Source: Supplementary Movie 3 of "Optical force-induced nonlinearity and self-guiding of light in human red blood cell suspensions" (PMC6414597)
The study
The authors suspend washed human red blood cells from donors in isotonic, hypotonic or hypertonic saline, send a laser beam through the suspensions, and examine the optical forces acting on cells in each buffer.

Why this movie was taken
It is one of a set made on a microscope to look at cells directly under a trapping laser, across buffers, wavelengths and objectives. By the supplement's listed order, this one is the hypotonic buffer (4.0 mg/mL NaCl, in which red cells take up water), with a 532 nm continuous-wave beam at 100 mW and a 100x oil objective (NA 1.3). Single panel, unstained greyscale microscope view recorded with a CCD camera; no fluorescent marker. The supplement says a circle marks the beam position in these movies, but none is evident in the first and last frames. No clock or scale bar is visible there; the time per frame and the moment the laser is switched on are not given. The authors assume a mean diameter of 9.6 µm for hypotonic cells. The small dark specks are not identified.

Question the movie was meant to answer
Does the laser beam affect the position or movement of the cells in this buffer, and if so, how?

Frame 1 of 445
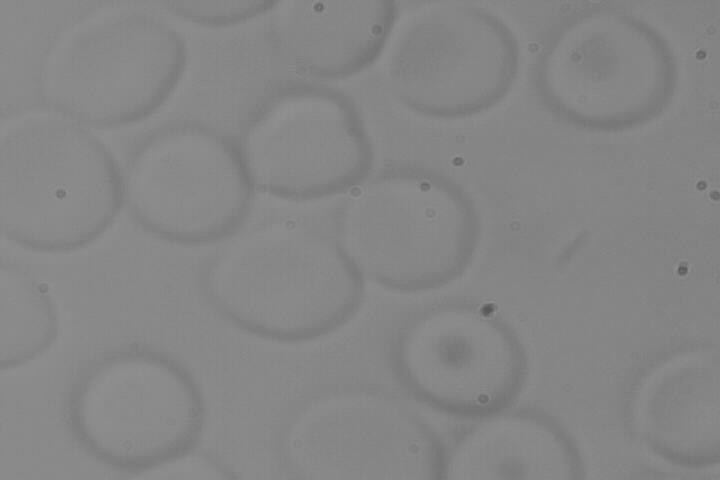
These are human red blood cells, each essentially a membrane bag of concentrated haemoglobin, with no nucleus and a spectrin-actin skeleton under the bilayer that normally holds a flexible biconcave disc. In 4.0 mg/mL NaCl, less than half isotonic strength, water enters down the osmotic gradient, largely through aquaporin-1. The cell rounds up by using spare membrane area, and its haemoglobin is diluted. That lowers the cell's refractive index, though an intact cell should stay optically denser than the saline, so a focused beam should still draw it toward the brightest light and also push it along the beam. Haemoglobin also absorbs at 532 nm, so heating could contribute. The experiment asks whether these forces are strong enough to move swollen cells.

At this point the cells look swollen but not uniformly so: most have broad, rounded outlines and featureless interiors, while a few keep a darker centre, probably a residual dimple, though focus could contribute. Several near the middle of the field touch or partly overlap, and one has a flattened, slightly indented flank, so its membrane is probably not fully taut. In osmotic fragility tests about half of human red cells lyse at 0.41% NaCl (PMC12920795), almost exactly this strength, so the intact-looking cells may include survivors and partly emptied ones; the faint, unstained contrast cannot show which have leaked haemoglobin. One frame reveals no motion, and no beam is evident, so this arrangement serves as the reference.

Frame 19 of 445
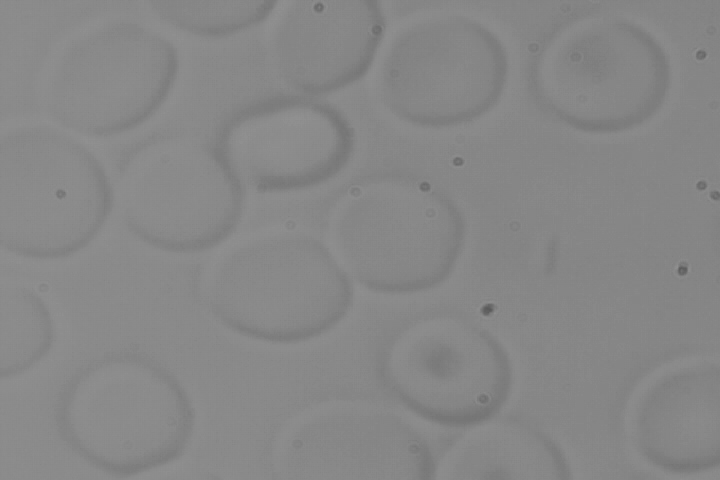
One swollen cell, the one whose flank was already flattened in the cluster, is narrowing in projection. Its top and bottom edges approach each other while its long dimension barely shortens, and its outline darkens even as the other rims fade. That fading affects the whole field, so it is probably a shared change of focus or lighting, which makes this cell's opposite change stand out. It is probably tilting toward edge-on; losing volume that selectively is less likely. In optical traps, disc-shaped red cells feel a torque that turns their plane parallel to the beam (PMC9867239), which would fit a cell that still has spare membrane and is not a full sphere. No beam is evident, though, so contact with its neighbour or flow could also turn it.

The other cells largely keep their shapes and shift together by roughly a tenth of a diameter, mostly early on, and a small free rod moves the same way. This suggests bulk fluid or stage drift, not attraction. The dark specks stay put as cells slide past because they lie in the imaging optics: the same pattern recurs in other films of the set. They therefore cannot tell fluid drift from a moving stage. The narrowing cell's lower edge moves against the common drift, so its change is local.

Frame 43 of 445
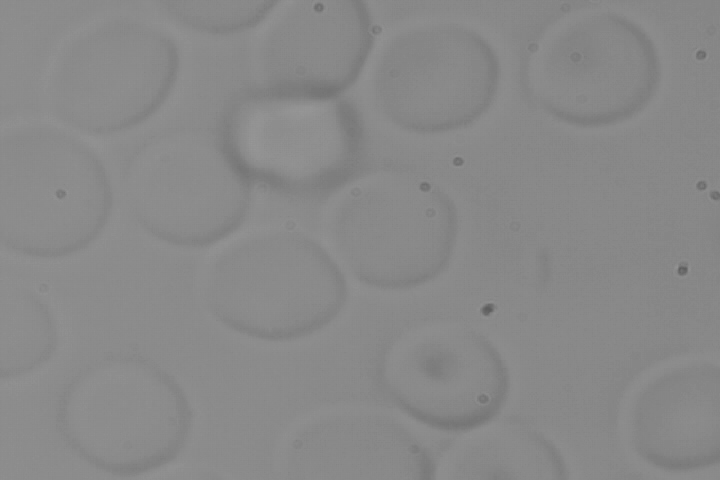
The distorted cell is probably being shifted along the optical axis while its neighbours close in. Its rim steadily broadens and blurs and its interior brightens, while other cells stay in similar focus, so defocus of this one cell fits better than a change in its haemoglobin. A beam does two things to a cell denser than its medium: the gradient force draws it sideways into the brightest light, and the scattering force pushes it along the direction of the light (PMC7140472), so movement out of focus is what the second would produce. The cell also regains width across its short axis and becomes blocky, which weakens my earlier reading of a progressive turn to edge-on; partial rotation back or deformation against neighbours is possible, and blur exaggerates its size.

The cell above moves down against it, forming a dark, flattened contact, and the left neighbour edges in from the opposite side to cells approaching from the right. This convergence weakens my "bulk drift only" interpretation and suggests local attraction, plausibly the gradient force. Drift still contributes: the distant right-hand cell and the tumbling rod also move left, and the dimpled cell shifts slightly away. Heating-driven flow remains possible, with no beam visible.

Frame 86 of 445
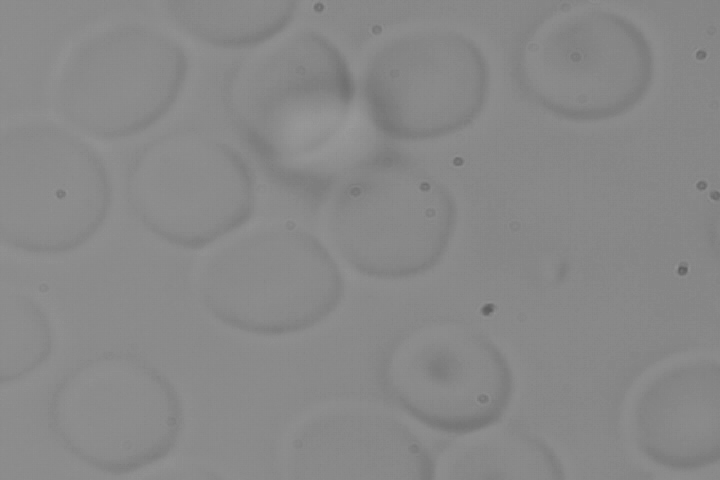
The cell above is now riding over or under the defocused cell, so the two are stacking along the optical axis. The upper cell's lower margin advances as a curved edge across the bright interior, until it covers much of its neighbour by frame 86. It stays rounded and fairly sharp, while the first cell becomes still more diffuse. This supports axial displacement, and it suggests the earlier "flattened contact" was the start of overlap rather than a firm barrier.

Other cells close in from different sides: the upper-right cell moves left and down, the lower-right cell rises, and the cell at the top edge descends. More distant cells move little. Uniform drift cannot produce this, so a local attraction is now the better reading, probably the gradient force on haemoglobin-containing cells. A tight focus should pull only cells it overlaps, so contact or heating-driven flow may recruit the outer ones. The tumbling rod wanders back and forth, showing no steady inflow there.

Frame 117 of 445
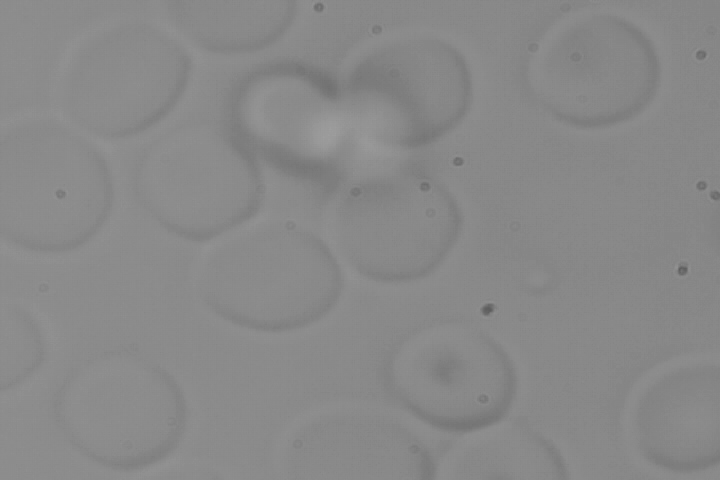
A second swollen cell is now repeating the first one's response, and it does so in the same place. The cell that had slid across its defocused neighbour narrows from top to bottom, and its faint rim becomes a broad, dark, blurred band, mostly after frame 101. It lies within about a fifth of a cell diameter of where the first cell turned, while the first cell's pale, out-of-focus image has moved off by more than half a diameter toward the upper-right cell. The change in the second cell probably reflects tilting plus displacement along the optical axis; local deformation is possible, but haemoglobin loss would not explain the stronger rim. The upper-right cell moves left and its inner edge overlaps the bright patch, which probably marks out-of-focus cells bending the light like lenses.

A response that stays at a fixed spot while the cells change strengthens the case for a localized optical trap there, with the first cell already slipping out of it. The upper-right cell moves against the slight rightward shift of several others, including the far-right cell. The lower-right neighbour no longer rises and shifts slightly outward, so attraction is not uniform around the cluster; crowding or drift may oppose it. The free rod fades into a pale blur, probably leaving focus.

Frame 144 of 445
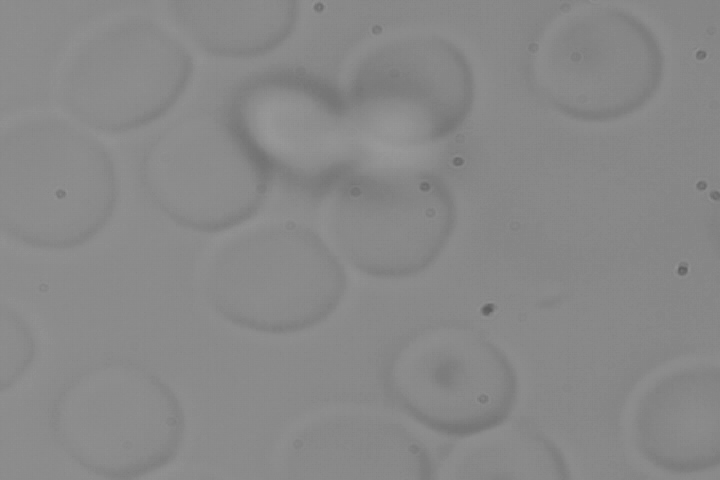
The trap-like response is now deepening in the two cells already affected rather than spreading. The second cell's rim broadens into a softer, wider shadow and its interior brightens, while it regains short-axis width and its long axis swings. It is probably still shifting along the optical axis and rotating; real swelling can't be read from so blurred an outline. The small bright spot at the junction disperses after about frame 126, leaving two pale lobes joined at a waist, so the two cells probably overlap only partly instead of forming a neat stack.

The third cell barely advances and keeps a sharp outer rim, so I called its joining too early: the pale lobe now hides more of its lower margin. The lower-right neighbour reverses its outward shift and edges inward, against the slight rightward movement of several cells, while the left neighbour's approach is partly shared drift. Local attraction still fits, with crowding perhaps limiting entry. The rod returns as a thin streak, so tumbling contributed to its fading.

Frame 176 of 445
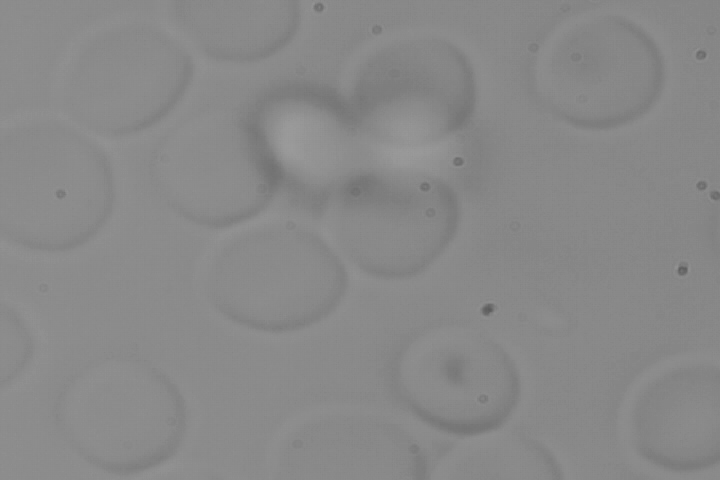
The second cell is moving further across the spot where the first one turned, in the direction the first one left. Its left margin advances gradually and its long axis steepens, while its dark rim stays broad and its interior brightens. Continued tilting and axial displacement fit better than swelling or haemoglobin loss. The first cell's image spreads even wider, with a faint shadow emerging on its outer side, so it is probably still farther from focus.

The left neighbour follows inward, and its upper right flank lies under the second cell's blurred rim. It may be following through contact or feeling a weak pull itself. The third cell hardly moves, but its lower margin now shows as a curved edge across the pale lobe, so it does partly overlap the first cell rather than being progressively hidden, as I suggested.

The lower-right neighbour holds nearly still, so its recent approach has stopped without becoming capture. Small shifts elsewhere differ in direction, including downward above and upward below. Weak flow could contribute, but steady long-range attraction is not established.

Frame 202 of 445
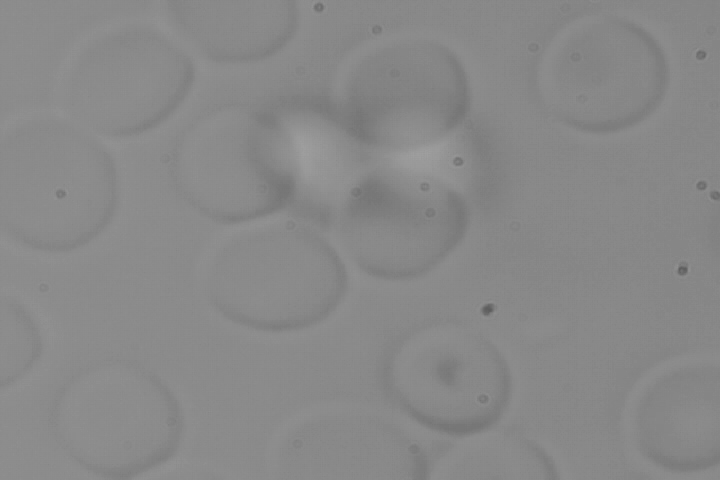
The left neighbour is now sliding over or under the second cell, repeating the step by which the second cell joined the first. It advances mostly after about frame 189, and by frame 202 its inner margin shows as a curved edge across the second cell's pale interior. That margin stays fairly sharp, so this cell has probably not yet shifted far along the optical axis. The second cell's dark rim meanwhile disperses into a broad shadow, which fits further defocus, with the left neighbour's overlap also masking it.

Successive overlap supports a trap recruiting cells one by one, although weak flow could help. The third cell edges left and slightly further over the first, but remains in focus. The lower-right neighbour slips gradually sideways, perhaps displaced by crowding. Cells farther away shift only slightly, and not all toward the cluster: the far-right cell moves a little outward. Strong long-range attraction therefore remains unsupported.

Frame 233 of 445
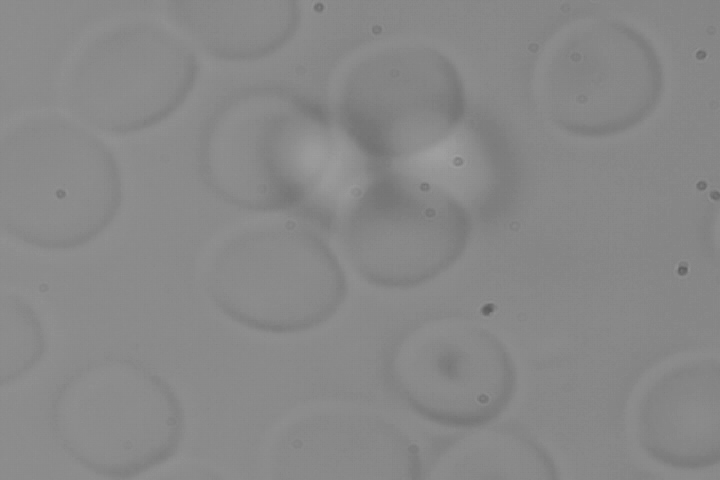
The left neighbour is being drawn deeper into the cluster, so recruitment now continues with a fourth cell. It slides steadily inward and slightly upward by roughly a quarter of its diameter, and its leading margin crosses more of the second cell's bright interior. Its outer rim is softening into a broader ring, so it may be starting to shift along the optical axis or tilt, as the first two cells seemed to do.

The two pale lobes are separating: a darker waist opens between them, and the first cell's outer shadow moves farther out. That cell is already more than a diameter from the spot where it turned, so the trap has lost its hold on it. The second cell may be pushing it, but a scattering force that carries a cell along the beam, away from the focus, would also loosen the sideways grip; continued defocus could spread its image too. The third cell creeps down toward the junction, while the lower-right neighbour slips outward, fitting crowding. The far-right cell now edges inward, reversing its earlier drift, and a cell enters at the right edge; weak flow could explain both.

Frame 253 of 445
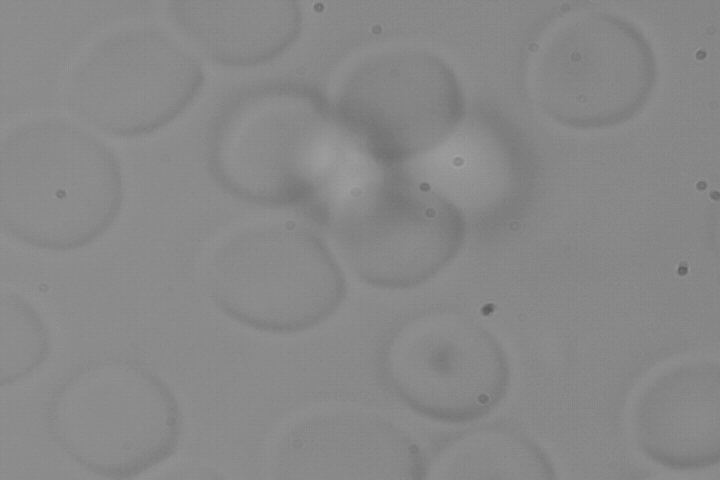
The left neighbour is now responding as the first two cells did, and in the same place: its thin rim becomes a broad, dark ring as it settles over the spot where each of them turned. It is probably shifting along the optical axis, perhaps with some tilt. Its broad outline does not narrow much, making a full turn to edge-on unlikely. Three cells changing in turn at one fixed spot fits a stationary beam better than contact between particular cells.

The second cell's pale interior moves off that spot toward the junction, while the first cell's outer shadow slides farther away beyond it. Both leave toward the same side. Newcomers could be displacing them, or the beam could be carrying them past its focus, although increasing defocus could also spread their images. The third cell creeps downward and stays in focus. The lower-right neighbour barely moves, and its upper left margin is lost under the second cell's shadow.

Among the outer cells, the top-edge and upper-left cells and the dimpled cell all shift slightly toward the cluster, but the far-right cell moves upward as well as inward. Weak convergent flow is possible, but these small steps do not establish long-range attraction.

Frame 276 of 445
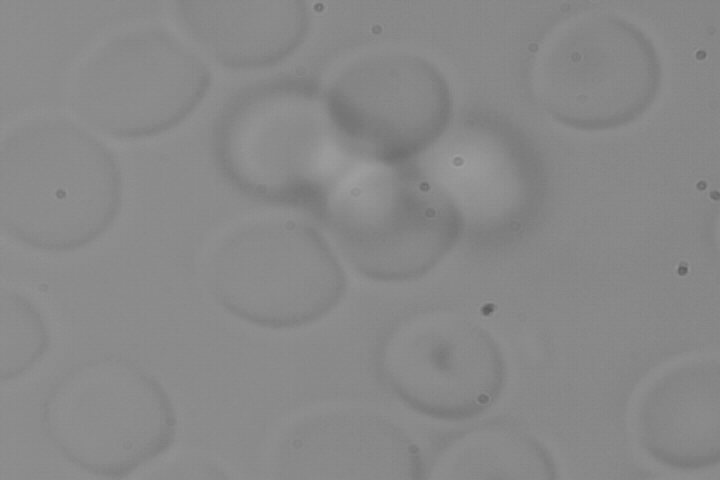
The lower-right neighbour is now being drawn into the cluster. It rises gradually, by about a twentieth of its diameter, and its upper-left margin, previously lost in shadow, emerges as a curved edge across the second cell's pale interior. It therefore overlaps that cell instead of being crowded out, which revises my emphasis on crowding. Its outer rim stays fairly sharp, so large axial displacement is not evident, and part of this overlap comes from the second cell sliding beneath or above it.

The third cell slides left, mostly after about frame 261, and a dark band deepens where it overlaps the second cell's rim. This runs against the small rightward shift of the upper cells around it, so shared drift cannot explain it; a local optical pull toward the spot where the others turned fits better. The left neighbour's ring continues to darken and broaden, consistent with further axial displacement.

The first cell's shadow keeps moving outward, whether nudged by other cells or carried by the beam, and drift may help. Upper cells edge right while several lower ones edge left, suggesting weak shear or circulating flow, not uniform inflow.

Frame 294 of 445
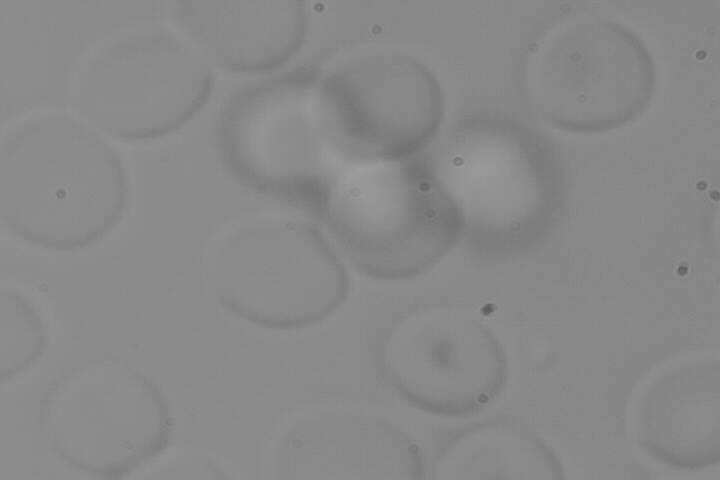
The earliest captured cell keeps moving away from the cluster as later arrivals move in. Its diffuse pale image and outer shadow slide gradually outward, and the darker waist between it and the central pale lobe deepens. The far-right cell drifts the opposite way, toward the cluster, so I no longer think drift helps carry the first cell. The cell is now well outside the spot where cells turn, so later arrivals can at most be shouldering it through neighbours; residual push from light scattered through the cluster is another possibility, and further defocus could still exaggerate the movement.

The third cell slides left over the left neighbour, faster after about frame 285. The dark band, once near its edge, now crosses its interior, marking deeper overlap with a blurred rim, while its own outer rim stays fairly sharp. The left neighbour edges inward to meet it; the lower-right neighbour hardly advances.

The top-edge, far-left and dimpled cells also shift slightly inward, but two cells along the bottom move outward. Weak convergent flow may assist local trapping, but uniform long-range attraction is still not supported.

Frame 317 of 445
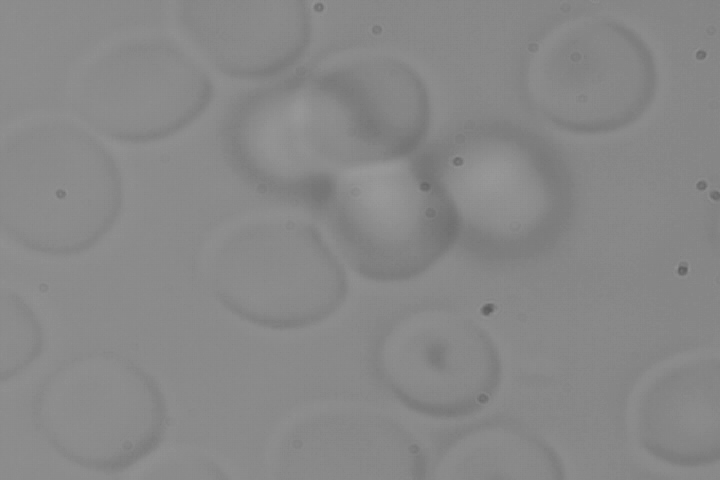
The third cell is being drawn further over the left neighbour, toward the spot where that cell and the two before it went out of focus. It slides left, mostly after about frame 305, keeping its outer rim fairly clear. The left neighbour edges inward beneath or above it and its interior brightens, so the two are stacking more deeply.

The second cell is sliding under or over the lower-right neighbour. Its pale, defocused image spreads across more of that cell's interior, and its dark halo falls along that cell's rim, especially on the flank facing the first cell. The lower-right neighbour itself hardly moves, and its outer edge stays narrow and well focused, so the darker rim probably comes from the second cell's halo rather than from capture. The first cell's diffuse image creeps slightly farther outward.

Outside the cluster, the top-edge cell descends toward it, but the far-left cell moves down and the dimpled and lower-left cells drift left. These mixed directions support weak circulation, with clear attraction remaining local.

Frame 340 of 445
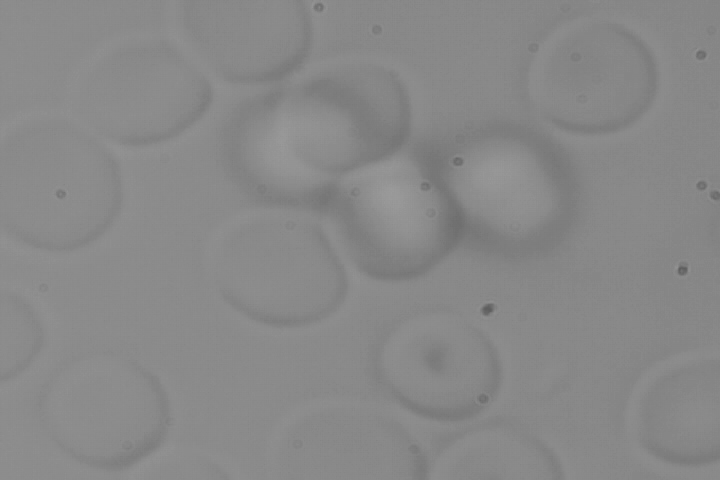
The third cell is being pulled further over the left neighbour, and the two are now close to a true stack. It slides left by roughly a sixth of its diameter, slowly at first and faster after about frame 332, and its leading margin now shows as a curved edge well inside the left neighbour's pale interior. Its exposed rim stays fairly clear, so it has probably not yet shifted far along the optical axis. Quickening as it nears the spot where earlier cells turned fits a local gradient force acting on more haemoglobin-rich volume, though reduced crowding could also help.

The left neighbour's outer rim becomes more diffuse, consistent with further defocus. A broader pale patch fills the lower-right neighbour while its outer margin holds still and in focus, so the patch is probably the defocused second cell seen through it. The first cell hardly moves, so its displacement has stalled.

The top-edge cell descends slightly and the lower-left cell edges right, both toward the cluster, but the dimpled cell moves slightly away. An intact-looking cell bordering the cluster stays in focus, so proximity alone does not guarantee capture.

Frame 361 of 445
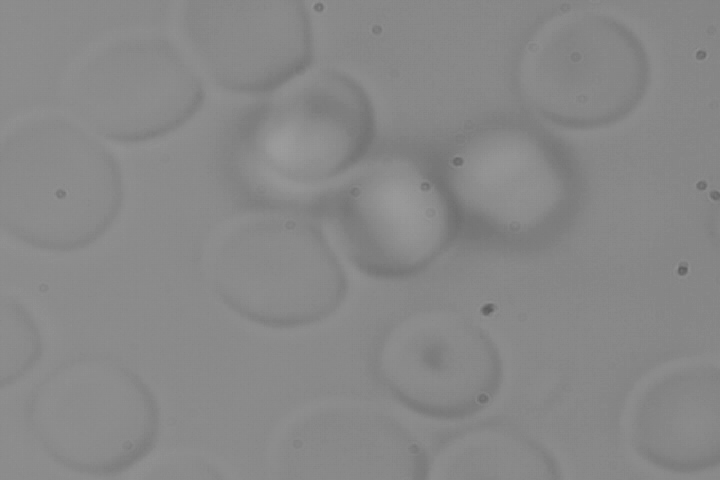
The third cell now sits largely over the left neighbour, completing the stack it had been approaching. It travels about a third of its diameter leftward at a fairly steady pace after roughly frame 343, and about twice as fast as before. Its lower margin closes into a curved edge inside the left neighbour, and the overlap brightens into a compact patch, probably because two haemoglobin-filled cells bend the light in series. This cell moves away from the central pair, reopening a gap there, and arrives over the same spot where the first, second and left cells each went out of focus. The strongest pull is therefore probably at that spot.

The top-edge cell descends until its lower flank meets the stack and looks blunted and darker, perhaps pressed by contact. It may be the next recruit, although the upper-left, lower-left and far-right cells all shift left, so drift makes a small contribution to the third cell's motion too. The first cell's outer margin moves outward again by about a tenth of a diameter, against that shift, so its stall was temporary, and its outline becomes more angular. The dimpled cell and the intact-looking cell bordering the cluster barely move.

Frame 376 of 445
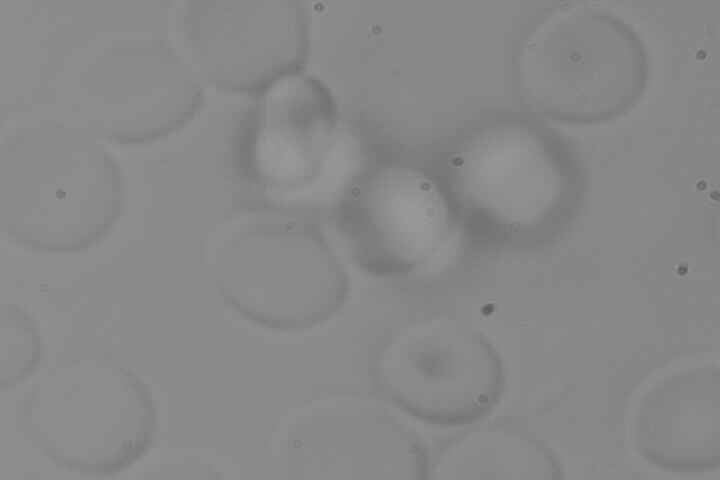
The third cell is now turning in the trap, as the first two cells seemed to do soon after capture. Its exposed flank moves steadily inward while the opposite flank stays put, so it narrows by nearly a third and lengthens only slightly along the other axis. Its rim also darkens. Tilting of a still-flattened cell toward the beam axis fits best, although stretching or bending by optical forces could contribute; losing volume this selectively is unlikely.

As it narrows, more of the left neighbour's pale, defocused image shows on the side facing the central pair, so the two remain stacked but less fully covered.

In that pair, a pale crescent appears beyond the lower-right neighbour's outer flank from about frame 369. This is probably the defocused second cell sliding out from under or over it, on the same side toward which the first cell left. The top-edge cell keeps contact but does not advance, so its recruitment is unconfirmed. Cells outside the cluster barely shift, so drift cannot explain the turn.

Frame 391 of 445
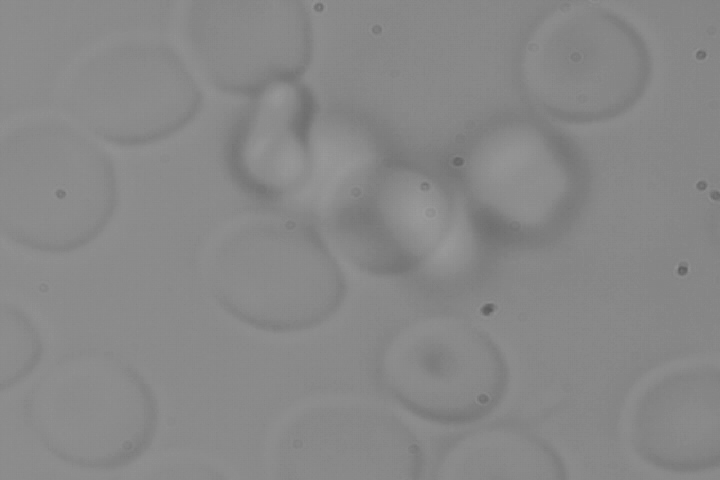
The third cell is turning further, and its outline becomes notched. Its flank facing the left neighbour goes from convex to straight to concave, mostly after about frame 383, giving a kidney-shaped outline with a dark, thick rim at the notch. A red cell that keeps a dimple would show a hollow flank like this when it turns toward edge-on, so tilt alone may explain it; bending under uneven optical force or pressure from neighbours could add to it. Either way this swollen cell is not a full sphere and must still have spare membrane.

The left neighbour's diffuse, pale image spreads toward the central pair as the third cell edges the other way, so the stack is coming apart sideways. The earlier occupant is leaving on the side from which the newcomer arrived, and on the same side as the first and second cells left, so a direct shove by the newcomer explains it poorly. The beam may be pushing cells past its focus and slightly to that side, though further defocus could add to the spread.

In the central pair, the second cell's pale crescent widens beyond the lower-right neighbour's edge, which remains a narrow line across it. The first cell stays about where it was. Cells outside shift only slightly, so these changes remain local.

